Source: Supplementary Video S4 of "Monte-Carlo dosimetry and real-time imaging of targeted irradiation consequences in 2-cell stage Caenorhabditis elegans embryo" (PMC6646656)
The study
The authors use a charged-particle microbeam to hit one chosen cell nucleus in living two-cell C. elegans embryos with a counted number of 3 MeV protons, calculate the energy deposited, and follow the embryos by time-lapse imaging.

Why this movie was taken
It is the irradiated embryo of strain MG152, in which the histone H2B is tagged with GFP, so chromatin is bright in interphase and mitosis; a separate movie shows a control. The nucleus of AB, the larger anterior cell, was targeted at time 0 (10,000 protons in the matching figure; beam spot 1.5 µm). P1, the smaller posterior cell, was not targeted. The small extranuclear GFP spot at the anterior end, here on the left, is a polar body. Single panel, greyscale epifluorescence, 63x objective, one image every 10 s, clock from 00:00 to 20:00 min. Scale bar probably 10 µm, as in the paper's figure.

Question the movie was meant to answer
How do the chromatin and the cell divisions behave after irradiation of the AB nucleus, in the targeted cell and in its untargeted neighbour?

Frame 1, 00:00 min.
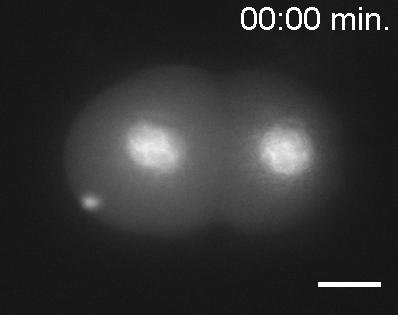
The two cells of this embryo, AB in front and P1 behind, are both approaching their next division, with intact-looking nuclei. H2B-GFP fills each nucleus, about 8 µm across, in a mottled pattern without separate chromosomes or a metaphase plate. That fits replicated chromatin beginning to condense inside a closed envelope, so late interphase or prophase; the pattern alone does not say how close AB is to mitosis. The fainter cytoplasmic glow is probably largely the maternal pool of unincorporated histone, plus out-of-focus light. A cleft marks the AB-P1 boundary, and the polar body, discarded in meiosis, sits at the anterior edge.

In normal embryos these cycles alternate DNA replication and mitosis with almost no gaps, running on maternal supplies. AB divides about two minutes before P1, because it inherits more of the mitotic activators PLK-1 and cyclin B3 and because the ATL-1/CHK-1 checkpoint slows P1 more [PMC7859328].

The protons target AB's chromatin, where they should cause dense DNA breaks. The test is whether AB pauses, or condenses and tries to segregate broken chromosomes, and whether untargeted P1 keeps its own schedule. AB's nucleus is slightly elongated and unevenly bright, while P1's is rounder, but without a pre-irradiation image I cannot attribute that to the beam. No damage is evident yet at this resolution.

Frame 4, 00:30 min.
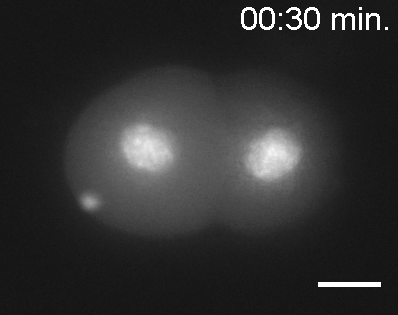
P1's nucleus is actively repositioned while both nuclei still look closed and filled. It travels about 2 µm toward the AB boundary, mostly in the first 20 s and then slowing. The polar body and cell outlines stay almost put, so the embryo did not simply drift. Just under 0.1 µm/s suits dynein pulling on astral microtubules that carry the nucleus with its centrosomes. In normal P1 cells such forces also turn the centrosome pair onto the anterior-posterior axis, often drawing the nucleus forward, and this may be part of that process. Centrosomes are unlabelled, so rotation itself is not shown.

AB's nucleus shifts about 1 µm anteriorly, possibly ordinary centring. H2B-GFP remains mottled in both nuclei, without separate chromosomes or fragments. The dense breaks expected in AB have therefore caused no visible chromatin collapse in 30 s, which is too soon to reveal a checkpoint delay. P1's movement suggests its cytoskeletal machinery is working.

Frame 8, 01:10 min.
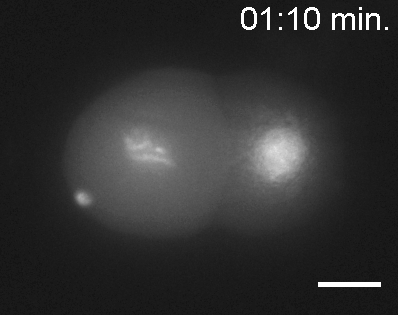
AB has entered mitosis despite being hit, with no obvious arrest. Between about 00:40 and 01:00 its diffuse nuclear H2B-GFP fades, leaving condensed strands. This suggests that the nuclear envelope became permeable and unincorporated histone escaped into the cytoplasm. By 01:10 the chromosomes are gathering into a ragged band, about 8 µm long and roughly along the embryo's long axis. That fits prometaphase on the transverse spindle AB normally builds, with microtubules probably capturing kinetochores. The separate strand and bright clump could be chromosomes still congressing or damaged chromatin. In the study's unirradiated H2B-GFP embryo, AB shows separate rods spread around a ring at this step, so the early clumping here may be abnormal, although the viewing angle could differ.

Such rapid entry means AB was probably already in prophase at time 0. The beam may have struck replicated chromosomes too late for a checkpoint to hold them; early embryos are also known to have a relaxed damage response [PMC6563053].

P1 keeps a round, filled nucleus, though blurrier as it leaves focus. Its nucleus slides about 1 µm back from the boundary, so its earlier move was a rocking rather than a lasting advance. Its lag behind AB matches normal asynchrony.

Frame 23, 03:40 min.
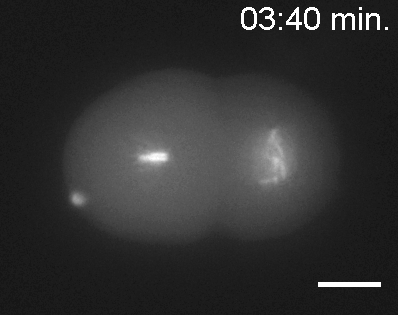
AB has aligned its chromosomes despite the irradiation. The ragged 8 µm band tightens unevenly into a thin plate by 03:20, then becomes a shorter, thicker, brighter bar about 5 µm long. The bar's faintly doubled edge may be sister chromatids starting to separate, but anaphase is not yet certain. The loose strands are largely gathered in, favouring late congression over detached debris. Alignment does not prove intact DNA, however: C. elegans chromosomes are holocentric, with kinetochores along their length, so broken pieces can still attach to microtubules. Breaks may show only as bridges or lagging chromatin when sisters separate.

P1 condenses its chromatin gradually, then loses most diffuse nuclear H2B-GFP between 03:20 and 03:40, indicating nuclear envelope breakdown. Its chromosomes form an irregular band across the embryo's long axis, as expected for a spindle along that axis. P1 reaches this step roughly 2.5 minutes after AB, close to normal asynchrony, so neither cell shows an obvious arrest.

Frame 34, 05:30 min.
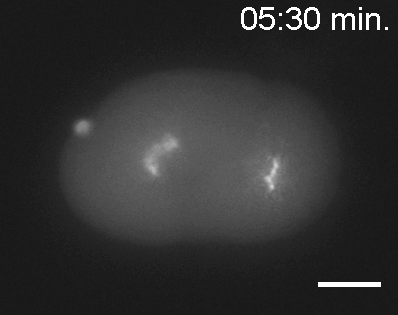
AB has entered anaphase, but its sister chromatids are failing to come apart. By 03:50 its bar has split into a V that opens posteriorly and stays joined anteriorly. The V then bows into a broad arc about 7.5 µm across, with chromatin still filling the middle at 05:30. In the unirradiated control, AB's sisters are two compact bars about 4 µm apart within 10 s of splitting and about 7 µm apart 90 s later. AB probably cleaved cohesin and its spindle is pulling with near-normal reach, but misjoined breaks or tangled DNA tether the sisters. Tilt could exaggerate the overlap, yet the link has persisted for 100 s. Anaphase came about three minutes after AB's envelope opened, as in the control, so neither the damage nor the spindle checkpoint has visibly held AB in metaphase. The doubled edge at 03:40 was probably early anaphase.

Untargeted P1 congresses its chromosomes into a sharp plate by 04:50, then shows a shorter, kinked one, still unseparated.

AB's arc skews as the AB-P1 boundary tilts, P1's plate shifts sideways and the polar body travels around the anterior surface. The control embryo does the same during AB anaphase, so this is probably the normal spindle skewing that reveals the dorsal-ventral axis, with some whole-embryo rotation. Spindle and cortical forces therefore continue despite the bridge.

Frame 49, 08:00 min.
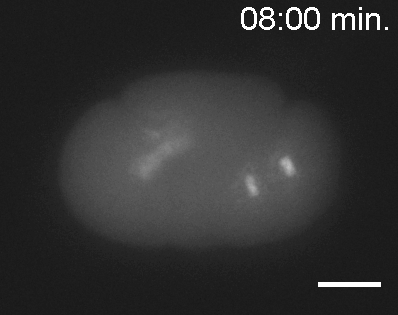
AB has begun cytokinesis although its chromatin is still one mass. The arc lengthens from about 7.5 to 10 µm and straightens as the anaphase spindle pulls its ends apart, yet H2B-GFP still fills the middle: a chromatin bridge. A furrow is visible by about 06:40, roughly at right angles to the bar and toward its centre, so the cleavage machinery does not wait for sisters to separate. The polar body appears to be drawn in with it, which would explain the faint streak now beside the bar; the control embryo's polar body is likewise carried in between AB's daughters, so a chromatin fragment is less likely. AB's chromatin dims while P1's stays bright, probably from decondensation or focus rather than bleaching.

P1 provides an internal control. Its plate splits at about 06:20, and the sisters reach 3.5 µm apart by 06:40, then slow to 6.5 µm, remaining compact with no bright bridge. It enters anaphase roughly 2.5 minutes after AB, the same lag as in the unirradiated control, so normal asynchrony persists and the visible segregation defect is confined to the targeted cell.

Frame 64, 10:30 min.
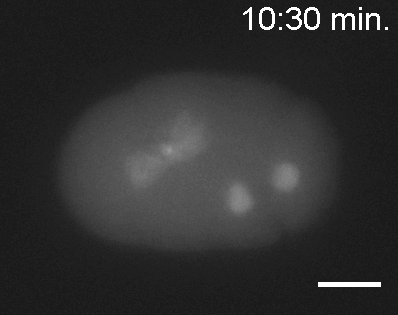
AB is leaving mitosis without resolving its chromatin bridge. Its single bar becomes a dumbbell from about 08:50: the two ends swell into diffuse, uneven lobes, yet H2B-GFP still links them through a narrow waist. The lobe centres remain about 9 µm apart, so segregation has stalled while decondensation, and probably nuclear envelope reassembly, goes ahead. This is late as well as incomplete: in the unirradiated control AB's daughters are two separate, round nuclei by about 07:20, whereas here AB's lobes take shape only as P1's daughters do. The faint streak beside the bar moves about 4 µm inward and ends as a bright spot at the waist. That path supports a polar body carried by AB's furrow, although pinched, compacted bridge chromatin could add to it. In other cells, trapped bridges delay final abscission through Aurora B, whose *C. elegans* form acts with the midbody nuclease LEM-3 [PMC5820297]; whether that happens here cannot be seen.

P1's daughters separate cleanly. Their compact bars round up after about 08:50 into nuclei 4–5 µm across, now 8 µm apart. A notch appearing by 09:20 aligns with the plane between them, so P1 is cleaving into EMS and P2. Mitotic exit thus runs in both lineages, while failed sister separation remains confined to AB.

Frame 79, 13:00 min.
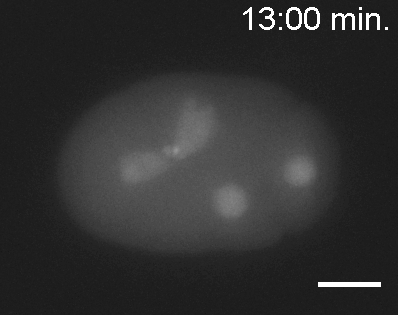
AB's daughter nuclei are re-forming while still tied together by the unsegregated chromatin. Both lobes become smoother and better outlined, consistent with chromatin decondensing and histone returning through rebuilt envelopes. Instead of rounding up, they taper toward the waist like teardrops. Their centres creep from about 9 to 10.5 µm apart and the pair bends at the waist, as if centrosome-linked forces pull each nucleus outward while the tether, probably held in the furrow, resists. The control shows how strong that restraint is: at the same stage its AB daughters are round and more than 20 µm apart. The posterior lobe looks larger, perhaps from unequal chromatin sharing, though tilt could contribute. A second, fainter spot now accompanies the bright one at the waist, making compacted bridge chromatin more plausible alongside the polar body. Completed abscission cannot be judged.

P1's daughters, EMS and P2, show what untethered nuclei do: both become round and swell to just over 5 µm, and separate from about 8 to 12 µm, with P2's moving posteriorly. They are probably already replicating DNA, as this cycle lacks a gap phase, but H2B-GFP does not report replication.

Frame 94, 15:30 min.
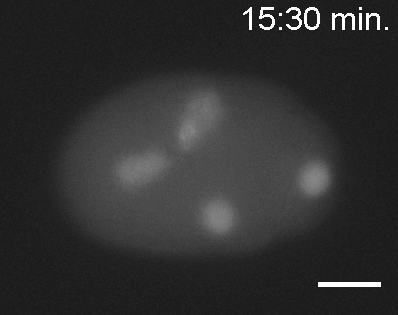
AB's daughter nuclei, ABa and ABp, lose their visible chromatin connection. The link's H2B-GFP fades steadily toward the cytoplasmic level from 13:00, a gap is clear by about 14:20, and almost nothing remains by 15:30. Such a gradual loss fits the bridge thinning below detection at least as well as a sudden break. The bright spots end up in ABp's tapered tip, where they form a clump that looks grainier after a small focus change at 14:20. They could be compacted bridge chromatin drawn to ABp's side, or a polar body overlying or being engulfed by ABp.

The nuclei drift only from about 10.5 to 12.5 µm apart; control sisters are about 19 µm apart by this time, so something still holds them together or their outward movement has failed. ABa's inner end blunts, but both stay elongated and dimmer than EMS and P2, the reverse of the control, where AB's daughters are the brighter pair. Damaged chromatin or abnormal envelopes that import histone poorly may contribute. Their total H2B-GFP differs by only about 15%, so a grossly unequal chromatin split is not supported.

EMS and P2 keep round nuclei, now about 16 µm apart: EMS's moves ventrally and forward, P2's moves toward the posterior cortex, mostly before 14:20. The four nuclei keep the order of the normal diamond, but its AB side is shortened.

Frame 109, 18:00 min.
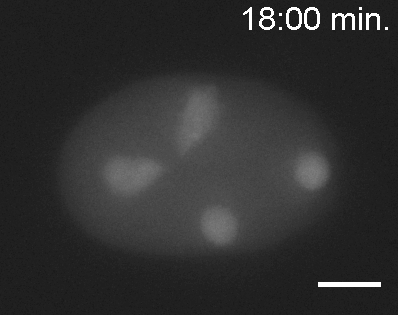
All four nuclei remain in interphase and are still growing, but AB's daughters cannot restore a normal nuclear shape. ABa swells mainly at its outer end, becoming a wedge about 9–10 µm long. ABp stays a dim spindle, and its grainy clump shrinks by about 17:00 to one small spot that then persists. The clump's loss may be compacted bridge chromatin decondensing or a change of focus; the lasting spot may be leftover bridge chromatin or the polar body, which in the control also stays visible between AB's daughters.

Both nuclei still taper toward each other although their centres move to about 14 µm apart. ABa's tip is also pointed again: a strand too thin to detect may still hold them, or the distorted envelopes may have kept their shape.

EMS and P2 stay round and grow to nearly 6 µm, as expected for nuclear import. Neither AB daughter shows condensation, about 17 minutes after AB's envelope broke down. In the unirradiated control, ABa and ABp already show coarse chromatin threads at this interval, so the AB lineage appears to be falling behind.

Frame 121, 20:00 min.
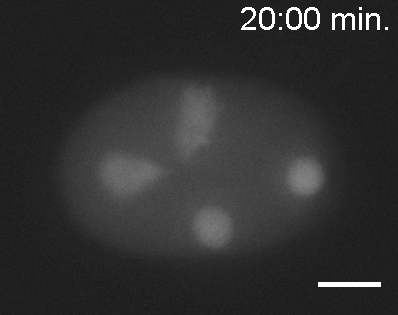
AB's daughters, ABa and ABp, remain in interphase with misshapen nuclei. ABa's nucleus lengthens only slightly, by about 0.5 µm to nearly 11 µm with its inner point, while ABp's outer end broadens. Their centres stay about 14 µm apart and their points still face each other, which fits a residual strand too thin to detect, although a stiffened envelope remains possible. ABp's inner end keeps a faint spot, perhaps leftover compacted bridge chromatin or the polar body.

EMS and P2 stay round, grow slightly past 6 µm and shift 1–1.5 µm anteriorly. P2's retreat from the posterior cortex suggests normal centrosome-driven centring.

No nucleus condenses. That is unsurprising for EMS and P2, whose cycles began later. For AB's daughters, it is now about 19 minutes since AB's envelope breakdown. In the unirradiated control, ABa and ABp break down their own envelopes about 18 minutes after AB did, with chromatin threads visible beforehand. Here they have not begun to condense, so their cycle is delayed by at least a minute and probably by two or more, perhaps through a replication checkpoint acting on damaged DNA. Over 20 minutes, irradiated AB divided without segregating its chromatin properly, while untargeted P1 divided normally, so the visible damage stayed within the targeted lineage.

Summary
The two-cell embryo runs rapid cycles on maternal supplies, with AB dividing ahead of P1. Proton-hit AB lost its diffuse nuclear H2B-GFP by about 01:00, suggesting it was already in prophase when struck. Its chromosomes aligned by about 03:20 and entered anaphase at 03:50, but the sisters stayed joined. The spindle stretched this chromatin from about 5.5 to 10 µm, while a furrow was visible by 06:40 regardless. From 08:50 the ends decondensed into linked lobes, which became the teardrop-shaped ABa and ABp nuclei. The visible link thinned away between 13:00 and 15:00, yet the nuclei still pointed toward each other at 20:00, only 14 µm apart.

Untargeted P1 followed about 2.5 minutes later: envelope breakdown at about 03:30, anaphase at 06:20 without a bright bridge, then round EMS and P2 nuclei. The machinery for spindle assembly, furrowing and mitotic exit therefore kept working in AB, while its chromatin failed to segregate, probably because misjoined or tangled DNA tethered the sisters.

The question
Largely answered. AB is not visibly held in mitosis: envelope breakdown to anaphase takes about three minutes, as in the unirradiated H2B-GFP control, but AB furrows around a chromatin bridge (05:30–08:00) and leaves misshapen, dim daughter nuclei (15:30, 20:00). In the control, AB's sisters separate cleanly, form round nuclei by about 07:20 and move more than 20 µm apart. P1 separates its chromatids cleanly (06:20–08:00), with the control's 2.5-minute lag behind AB. The visible damage stays in the targeted lineage, and P1 and the control argue against imaging toxicity. However, this compares one irradiated embryo with one control. The movie cannot prove that DNA breaks caused the bridge, exclude hidden damage in P1, or show whether ABa and ABp ever divide.

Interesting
1. ABa and ABp keep opposed, pointed nuclei and stay abnormally close after their visible link vanishes. A thin DNA strand may still hold them, or the envelopes may be abnormal. Confidence: high for the shape and spacing, low for the cause. Test: image lamin, membrane and DNA together, cut the gap with a laser, and remove LEM-3, a nuclease that processes bridges at the midbody [PMC5820297].

2. Neither AB daughter condenses its chromatin by 20:00, 19 minutes after AB's envelope breakdown, when the control's have already entered mitosis (after about 18 minutes). The study's other irradiated embryo (strain GZ264) agrees: ABp and ABa lose their nuclear signal roughly 25 and 28 minutes after AB, against about 17 in its control, and EMS now precedes ABa. This could be a checkpoint delay or slow replication of damaged DNA. Confidence: moderate to high for the delay, low for the cause. Test: repeat with and without CHK-1 or ATL-1 and time replication directly.

3. A bright clump appears in ABp's tip as the link vanishes (about 14:20), then shrinks to a spot that lasts to 20:00. It may be bridge chromatin or the polar body, which the control's AB furrow also carries inward. ABa and ABp hold similar total H2B-GFP, so any inequality in DNA shares is not gross. Confidence: low. Test: three-dimensional imaging with a membrane marker and DNA quantification.

